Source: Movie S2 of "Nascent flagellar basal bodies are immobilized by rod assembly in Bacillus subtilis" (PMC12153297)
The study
The authors use fluorescent fusions to flagellar basal body proteins to study where basal bodies sit and how they behave over time in the rod-shaped bacterium Bacillus subtilis, in wild type and in mutants of flagellar parts and regulators.

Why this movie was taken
Most of the study uses the C-ring protein FliM as the marker for basal bodies, so here it is imaged together with FliF, a transmembrane basal body protein. The cells (strain DB1413) are mutated for the flagellar rod and carry both fusions. FliM-HaloTag, stained with Janelia Fluor 549, is magenta; FliF-mNeonGreen is green. This is a single panel with both channels merged; the separate channels are Movies S3 and S4. Live cells on an agarose pad, TIRF microscopy (the plane nearest the coverslip), two channels taken sequentially, one image every 250 ms for 1 min. Scale bar 2 µm. A white arrow was added by the authors to point out a punctum of interest.

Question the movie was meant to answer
How are the FliM and FliF signals placed relative to each other, and how do the puncta behave over the minute?

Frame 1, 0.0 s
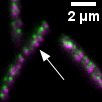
These *B. subtilis* cells are building flagellar basal bodies at many sites along the cell body. FliF is the transmembrane protein that forms the basal body's ring in the membrane. FliM belongs to the C-ring, which docks on the cytoplasmic face of the FliF ring and, in a finished flagellum, is the rotor's switch. Normally a rod then grows outward from this base through the peptidoglycan, linking it to the hook and filament. These cells are mutated for the rod, so their basal bodies probably lack that link through the wall and may be freer to drift in the membrane. The minute ahead tests whether FliM and FliF travel together, as parts of one complex should.

At the start, both proteins are concentrated in discrete puncta over a dimmer haze, probably unassembled or out-of-focus protein. Many FliM puncta have a FliF partner roughly 0.2–0.3 µm away, usually on the same side in the image even though the cells lie at different angles. The two rings sit only nanometres apart, so this offset is more likely channel misregistration than real separation. One cell has an especially bright cluster near its pole, perhaps several basal bodies crowded together. A single frame cannot show which puncta move, including the one marked by the arrow.

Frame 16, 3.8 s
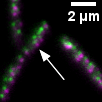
Most basal bodies hold their places over these four seconds, in all three cells. The same FliM and FliF puncta can be followed throughout, and the small shift they share is stage drift rather than movement in the membrane. A single membrane protein diffusing freely would typically wander about a micrometre in this time, so these puncta behave like large assemblies that are slow or confined. Losing the rod has therefore not set them visibly adrift on this timescale. The peptidoglycan or crowded membrane may restrain them even without a link through the wall, though slower wandering could still show over the minute.

The FliM–FliF offset also keeps its size and direction, which fits two proteins in one complex seen through misaligned channels. The complex at the arrow stays within about 0.05 µm, but its FliM dims by roughly 30% by 2.5 s and its FliF by about a quarter, while FliM in well-separated puncta further down the cell loses only 10–15%. Both signals at the arrow then begin to recover, which bleaching or C-ring loss would not explain; the whole complex probably sits briefly further from the coverslip. FliF brightness between neighbouring puncta near that cell's pole only fluctuates, giving no clear sign of assembly or merging.

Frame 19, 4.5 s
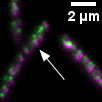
The basal bodies stay in place over this three-quarters of a second. Puncta in all three cells shift together by less than 0.1 µm, as expected from stage drift, and keep their spacing along each cell. FliM and FliF also keep the same offset, so nothing here suggests that C-rings are leaving or joining the FliF rings. The interval is too short to add much to the case for confinement, because a large complex diffusing slowly would also barely move.

Near the pole of the cell marked by the arrow, the elongated FliF patch now looks more like two touching spots. These are probably two neighbouring basal bodies close to the resolution limit, with small brightness changes making them easier to tell apart, rather than one assembly splitting. The FliM punctum nearest the arrow remains in place, with no clear movement relative to its neighbours.

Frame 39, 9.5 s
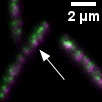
The basal body marked by the arrow makes a small move of its own. Between about 4.5 and 8 s its FliM punctum slides roughly 0.1 µm across the cell, away from the edge nearest the arrow, with a brief excursion toward the pole at about 6 s. The FliF signal beside it shifts the same way at the same time, by about 0.06 µm, while well-separated puncta further along the cell hold still, so stage drift cannot explain it. Both then stay in the new place through 9.5 s. This supports FliM and FliF sharing one complex that can slip locally in the membrane, probably within a gap in whatever confines it. Both signals also brighten until about 6 s, perhaps because the complex moves closer to the coverslip. The step is below the resolution limit, so two fixed neighbours changing brightness in opposite directions could mimic it, but they would have to do so in both channels together.

Other basal bodies remain in place in all three cells with the FliM–FliF offset unchanged. Several FliM puncta dim, including the bright polar cluster, which fits dye bleaching better than coordinated C-ring loss.

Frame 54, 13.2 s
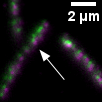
The basal bodies remain essentially fixed along all three cells. In the cell with the bright polar cluster, the cluster and the pairs of FliM and FliF puncta behind it keep their order and spacing for nearly four seconds, moving only by a small shift that the other cells share. Each position persists while puncta in all three cells soften together between about 10 and 13 s, a shared focus change, as expected of stable multi-protein assemblies rather than rings forming and dissolving.

The complex at the arrow stays where its step left it, with FliM and FliF together to within about 0.03 µm. It neither returns nor takes another step, so the earlier move was a brief slip followed by renewed confinement rather than the start of steady drift. Its FliM signal ends somewhat dimmer while FliF persists, probably from dye bleaching. The neighbouring FliF spots blur together and separate again, which looks like fluctuation near the resolution limit, not merging.

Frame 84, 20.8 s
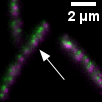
The basal bodies stay confined for another seven and a half seconds, including the one at the arrow. Its FliM punctum shifts by less than 0.1 µm, but FliM puncta further along the same cell and in the neighbouring cell shift by about the same amount in the same direction, so this is drift of the field. It has not stepped again relative to its neighbours. Most puncta have now kept their order and spacing for about 20 s. If they were diffusing freely, that would require a diffusion coefficient of only about 10⁻³ µm²/s or less, well below that typical of single bacterial membrane proteins. Something, perhaps the wall or a crowded membrane, probably still holds these rodless assemblies.

FliF in the bright polar cluster ends somewhat dimmer and more compact, while FliM beside it remains strong. Because the position and offset persist, bleaching or a slight focus change is likelier than loss of the FliF ring from beneath its C-ring.

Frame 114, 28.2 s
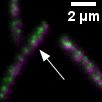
Most basal bodies remain confined through another seven and a half seconds, with no assembly or loss in any of the three cells. The complex at the arrow keeps its FliM beside the same FliF spot, and at about 27 s both shift together by about 0.04–0.05 µm, toward the pole and further from the arrow-side edge. Other puncta do not share this, so it looks like local jiggling of one complex within a confined patch. Its FliM also appears dimmer and drawn out along the cell from about 26 s, largely because FliM beside the next FliF spot, roughly 0.35 µm poleward, has brightened and the two blend.

Puncta in all three cells blur together at about 23 s and sharpen again by 24.5 s. Separate complexes are unlikely to change in step, so this is probably a brief focus shift. FliF in the bright polar cluster has broadened again while its FliM has weakened, reversing the earlier imbalance. That supports the earlier reading that the FliF ring was not lost, and suggests signal fluctuation and dye bleaching around a lasting assembly.

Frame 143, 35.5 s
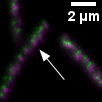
Most basal bodies keep their places for another seven seconds, and no complex clearly forms or disappears. FliM and FliF puncta in all three cells shift together by less than 0.1 µm, so this is again drift of the field. The arrowed complex adds a small excursion of its own: its FliM and FliF lean together by about 0.03 µm further across the cell at 30–33 s, then come part of the way back by 35.5 s. The two rings still jiggle as a unit within a confined patch rather than escaping along the membrane. The spread of FliM there from about 29.5 s is mostly the neighbouring C-ring, about 0.35 µm poleward, showing as its own spot.

The order of recognisable puncta has now lasted about 35 s, strengthening the case that most of these rodless assemblies are held locally, though the frames do not show by what. FliF near the arrowed cell's pole and both proteins in the bright polar cluster end dimmer but in place, probably from bleaching or focus. A FliM punctum further down the arrowed cell ends brighter beside its FliF partner, more likely flicker than C-ring growth.

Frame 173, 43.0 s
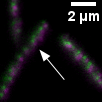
The basal bodies still hold their places, and near the arrow it is mainly brightness that changes. The arrowed FliM punctum dims briefly at about 38 s, recovers by 38.8 s and is dimmer again by 43 s, so that FliM about 0.6 µm away, toward the pole and on the arrow side, then looks equally bright. That second punctum has been visible beside its own FliF spot since the start, so it is a separate resident complex, and nothing hops between the two sites. Throughout, the arrowed FliM stays within about 0.05 µm of its place and next to its FliF, which remains. Gradual FliM dimming is therefore more likely dye bleaching and focus than loss of the basal body.

The FliM punctum further down this cell that ended brighter at 35.5 s has dimmed in place, supporting flicker over C-ring growth. In the neighbouring cell, a FliF punctum fades in the last frame as the whole field softens slightly, so this is probably focus rather than disassembly. The other cell's polar cluster and the FliM–FliF pairs behind it keep their order and offset.

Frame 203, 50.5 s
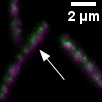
The basal bodies stay confined for another seven and a half seconds, and no complex clearly forms or disappears. In the cell with the bright polar cluster, the cluster and the FliM–FliF pairs behind it keep their order, spacing and offset while each brightens and dims in place. One FliF punctum between two of these pairs is as bright as at the start, but the FliM beside it has fallen to about 40% of its starting level, somewhat further than the 50–65% left in most isolated puncta. Some C-ring subunits may have left this complex, though uneven dye bleaching is likelier, and a FliM punctum in the neighbouring cell has faded as much beside a lasting FliF ring.

At the arrow, FliM and FliF lean together by about 0.04 µm at 46–47 s, again as one jiggling complex. Near that cell's pole, FliM ends as a continuous band while FliF again separates into two spots, consistent with close neighbours blending rather than merging. In the neighbouring cell, FliF is again visible as a spot from about 44 s, when puncta across the field sharpen together, which weighs against disassembly behind the fade at 43 s.

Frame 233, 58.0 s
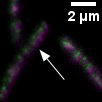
The arrowed basal body shifts again while most others stay fixed. By 52 s its FliM and FliF have edged toward the pole, close to the neighbouring complex. Between about 52.5 and 54 s the FliF spot then jumps back by roughly 0.13–0.15 µm, toward the arrow-side edge and away from the pole, while the FliF spot next to it does not move. FliM there shifts the same way as it fades to about a third by 55 s, and FliF halves. The complex may have slipped back across the cell and further from the coverslip, or a mobile complex may have faded or left and exposed a dimmer one behind it; one such event cannot decide. FliM about 0.6 µm away stays at its own site and only looks stronger by contrast.

Well-separated puncta in all three cells have stayed within about 0.05 µm for 58 s, which would put any free diffusion near 10⁻⁵ µm²/s, tightening the earlier limit. Most rodless complexes therefore appear held locally, probably by the wall or crowded membrane, though the frames cannot show which. FliF in the polar cluster weakens while its FliM persists, more likely from bleaching or focus than ring loss.

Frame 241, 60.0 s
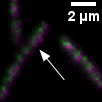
Nearly all basal bodies finish the minute where they began, with none clearly forming or being lost in these last two seconds. At the arrow, a faint FliF spot remains where the late shift left it, close to its starting place. FliM there is now too weak to locate, and the brief brightening at 59.2 s spreads over the arrowed complex and its nearest neighbour rather than marking a new move; by 60 s FliM in this stretch is an almost even band. FliF in the other cell's polar cluster is still there and brightens at times, which weighs against loss of its ring.

Over the whole minute, most isolated FliM puncta keep a FliF partner at a constant small offset, as expected of two rings in one complex seen through misaligned channels. The arrowed complex is the clear exception to the stillness: FliM and FliF there wander together by about 0.1–0.15 µm while their neighbours stay put. Most rodless basal bodies thus appear stable and confined, and at least one can slip locally with both rings moving together.

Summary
FliF forms the basal body's ring in the membrane, and FliM is part of the C-ring docked on its cytoplasmic face. These cells are mutated for the rod, which normally carries the structure outward through the peptidoglycan. At 0 s, all three cells hold many FliM and FliF puncta over a dimmer haze, with an especially bright cluster near one pole. Well-separated puncta stay within about 0.05 µm for the whole minute, so most rodless complexes appear stable and locally held, though the frames do not show by what. The arrowed complex moves. Its FliM and FliF slide together across the cell at about 4–8 s (FliM about 0.1–0.15 µm, FliF about 0.07 µm), jiggle by a few hundredths of a micrometre until 50 s, and shift back by about 0.13–0.15 µm at 52.5–54 s as both signals fade. The FliM punctum about 0.6 µm away is a separate complex, present from the start. FliM falls to roughly half overall, probably from bleaching, and puncta in all three cells soften and sharpen together several times as focus drifts, so the later frames are less certain.

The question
Placement: FliM and FliF share sites. One uniform offset of about 0.27 µm, with the same direction in all three cells, separates the two images, which indicates misaligned channels; once it is removed, most isolated puncta coincide. In crowded stretches some pairing could be chance. Behaviour: most pairs stay in place from 0 to 60 s, while at the arrow, which the authors' caption says marks a moving basal body, FliM and FliF travel together across the cell and neighbouring complexes do not. That supports one complex moving as a unit. The moves are below the resolution limit, so changing brightness of very close neighbours is not fully excluded, and after about 54 s FliM is too dim to follow. No rod-positive cells are shown here. In the paper's wild-type movie one arrowed FliM punctum wanders about 0.3 µm among fixed ones, so neither movie alone shows how the rod changes mobility.

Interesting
1. Most complexes stay put without an intact rod, and one slips. Earlier work in *B. subtilis* also found that under 20% of FliM foci moved considerably over seconds (PMC4627819). The wall, crowding or a partner protein may hold the still ones. I am fairly sure of the persistence and unsure of the cause. Tracking many puncta in aligned channels, with and without rod and after wall digestion in osmotically protected cells, would test this.

2. One FliF punctum behind the polar cluster keeps its brightness while FliM beside it falls to about a third by the end, somewhat further than FliM in most isolated puncta. C-ring subunits may leave or exchange, as known for FliM and FliN in *E. coli* (PMC4161238), but uneven bleaching is likelier. FRAP and fixed-cell bleaching controls would help separate them.

3. The arrowed complex dims and recovers in both channels in the first 6 s and fades in both after 53 s. It may change its distance from the coverslip as it slides round the cell, or a mobile complex may pass over a fixed one. I have low confidence in either. Three-dimensional two-channel tracking with a steadier dye could decide.

